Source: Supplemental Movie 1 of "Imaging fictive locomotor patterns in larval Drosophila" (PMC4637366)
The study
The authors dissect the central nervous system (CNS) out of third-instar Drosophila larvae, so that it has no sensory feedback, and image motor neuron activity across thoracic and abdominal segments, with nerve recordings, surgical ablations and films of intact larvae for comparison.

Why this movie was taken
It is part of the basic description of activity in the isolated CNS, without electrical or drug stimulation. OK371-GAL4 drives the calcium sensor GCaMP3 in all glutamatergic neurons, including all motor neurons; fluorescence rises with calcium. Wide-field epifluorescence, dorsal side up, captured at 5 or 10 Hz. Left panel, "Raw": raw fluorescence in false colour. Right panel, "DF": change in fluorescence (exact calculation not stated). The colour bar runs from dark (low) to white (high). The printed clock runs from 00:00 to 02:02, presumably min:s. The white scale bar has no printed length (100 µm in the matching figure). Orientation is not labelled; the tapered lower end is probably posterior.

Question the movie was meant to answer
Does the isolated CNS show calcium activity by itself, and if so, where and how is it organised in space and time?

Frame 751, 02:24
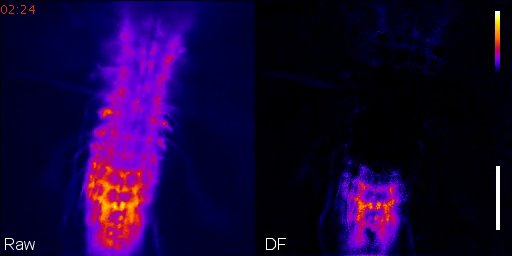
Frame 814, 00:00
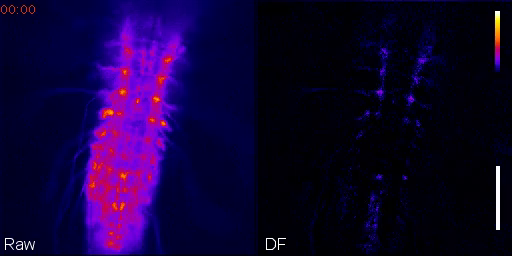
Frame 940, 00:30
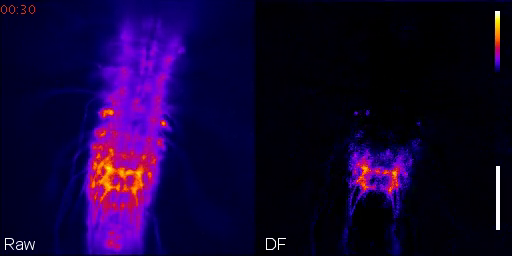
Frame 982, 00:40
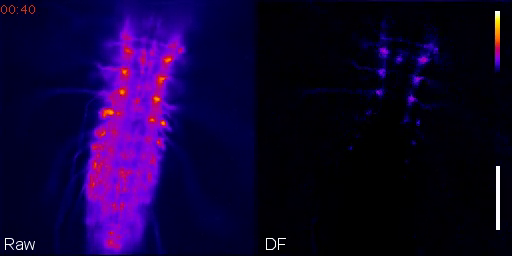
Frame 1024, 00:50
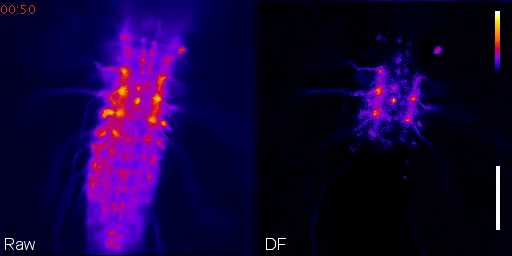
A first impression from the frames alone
Distant abdominal cells light during anterior recruitment, well ahead of the backward wave. A pair of compact spots appears at one abdominal level in frames 814 and 821. The member on one side recurs at the same place in frames 1022, 1024, 1122 and 1156, more faintly in 921 and 988, and in frame 151, while the surrounding abdominal neuropil is silent. I do not see it in the anterior phase of the sampled forward waves (251, 481, 586, 706). It cannot be a fixed hot pixel, because it is absent in many frames and has a partner at times. Inference: these may be glutamatergic neurons driven by long-range descending input, or themselves part of a long-range link, that report anterior state to the abdomen before the wave gets there. They could also be motor neurons with unusually low threshold.

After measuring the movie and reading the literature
Abdominal cell lights during long front-end bursts
In one isolated fly-larva nerve cord, a single spot on the right of a still-quiet mid-abdominal segment was lit before three of five backward waves, those with a long burst at the front (11 and 21 seconds ahead in the two with a visible start), and in none of five forward waves did it light clearly while the front was active.

What cannot be tested here comes first: the identity of the cell, what drives it, and whether it matters for backward crawling. No movie of this paper allows that, and the finding did not repeat in 2 informative movies.

In the isolated larval cord, thoracic and first abdominal segments are active together before backward waves. The first reader saw a cell further back light in this state. One such spot is real. It is about 3 px across, on the right at about A5, lit while the tissue around it is dark. The raw panel agrees, there is no drift, and in a scan of posterior-cord positions the maximum falls on it, 13 against a 99th percentile of 3.9.

Counts limit what can be said. It was clearly lit before 3 of 5 backward waves, those with a long anterior burst; in the two with visible onset it led its own segment by about 11 s and 21 s. In 2 of 5, with weak bursts, it did not clearly rise. In 5 of 5 forward anterior phases DF stayed at zero; corrected raw was up to 3 units higher, against 11-12 in the backward plateaus. All of this is one spot in one preparation.

Other parts fail. The 'partner' is a midline structure that decays once; the mirror position, x about 94, has a weaker response. The spot is one to two segments behind the active edge, not several.

The likeliest reading (inference, about 45%) is a glutamatergic interneuron active in the anterior synchronous state. Against driving by the burst, in one of two visible onsets it half-rose about 6 s before the main burst. A bright antero-lateral cell has a similar history, but the match in the forward clip rests on the opening decay. A low-threshold motor neuron (35%) is a serious rival. Uncorrected brightness rises with every local wave; my bleed correction assumes that this is neuropil light, so I cannot say that the cell ignores its own wave, and after correction small rises remain at waves 2 and 5. An in-focus neurite is also possible.

The paper describes the anterior state but measures hemisegment regions; Figs 1, 3 and 4 and the text searched do not report the cell. Figs 2 and 5-9 were not viewed. Park et al. 2018 is nearest: anterior bursts often precede backward waves, and pattern-specific interneurons were found, but thoracic, likely cholinergic and peaking in the wave. Lemon et al. 2015 timed single neurons. What remains new is one unreplicated A5 spot: a small lead, best settled by sparse labelling and imaging A5 in more preparations.

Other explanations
(1) Low-threshold or tonic motor neuron at the posterior fringe of the anterior burst, about 35%. For: spot amplitude falls toward it along the right column (about 42, 18, 9 for A2-A4), R is one segment step beyond; uncorrected R rises with each local wave, which the bleed correction may have removed. Against: R (16) is brighter than the A4 spot, lies about 11 px lateral to the extrapolated column, corrected R falls from plateau to wave at waves 3 and 4, and is at most slightly raised in forward anterior phases.
(2) In-focus neurite or varicosity of a long-range cell, about 15%. For: about 3 px (5 µm) across and alone. Against: nothing measured. Needs morphology.
(3) Artefact, about 5%. Hot pixel, drift, DF processing and spread light are made unlikely by the raw trace, timing, registration, spatial scan and dark ring.
(4) Light-onset response: could explain frames 151 and 814, not 985-1027 or 1099-1186.
(5) Left spot only: calcium left over from before the clip; likely.

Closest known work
Nearest: PMC6037780 (Park 2018; opened, passages). Same: isolated CNS, anterior synchronous ('AT') activity, mostly T1-A3 and often preceding backward waves, and single neurons tied to a motor pattern. Differs: Seta (T1) and Leta (T3) are thoracic, likely cholinergic and peak during the backward wave. Left as new: one A5-level spot in a glutamatergic line lit in the anterior state, unreplicated.
PMC4918770 (Lemon 2015; opened, passages): single-neuron timing across the CNS; VNC cells peak during or after backward waves or twice (68/24/7%). No such abdominal cell described.
PMC6097840 (MDN 2018; opened, passages): descending MDNs drive A18b (cholinergic) via A1, and Pair1 (GABAergic); a possible route, not this cell.
PMC10409504 (Liu 2023; opened, passages): A31c, GABAergic, A2-A8, synchronous interwave activity; many segments, inhibitory.
PMC8134441 (Canon), PMC6572865 (Ifb): abstracts only; segmental wave-related interneurons, Canon cholinergic.

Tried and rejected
- Left-right pair with x=123: rejected (midline, one decay).
- Lateral series: R-1 (161,150) barely changes (39.6 vs 38.3; 36.0 vs 36.1).
- Centre-minus-surround as activity: misleading, gives a false ramp before wave 5 as the ring dims. Replaced by raw R minus 0.58 x ring, which has its own circularity for wave responses.
- Herald of every backward wave: rejected, 3 of 5.
- 'Ignores its own wave': withdrawn as untested.
- Strict coupling to upR: not supported (lag, forward r=-0.06).
- Drift or hot pixel: rejected.
- Homologues in S2/S3: 0 of 2; the same test does find S2's anterior spots (about 19-20).

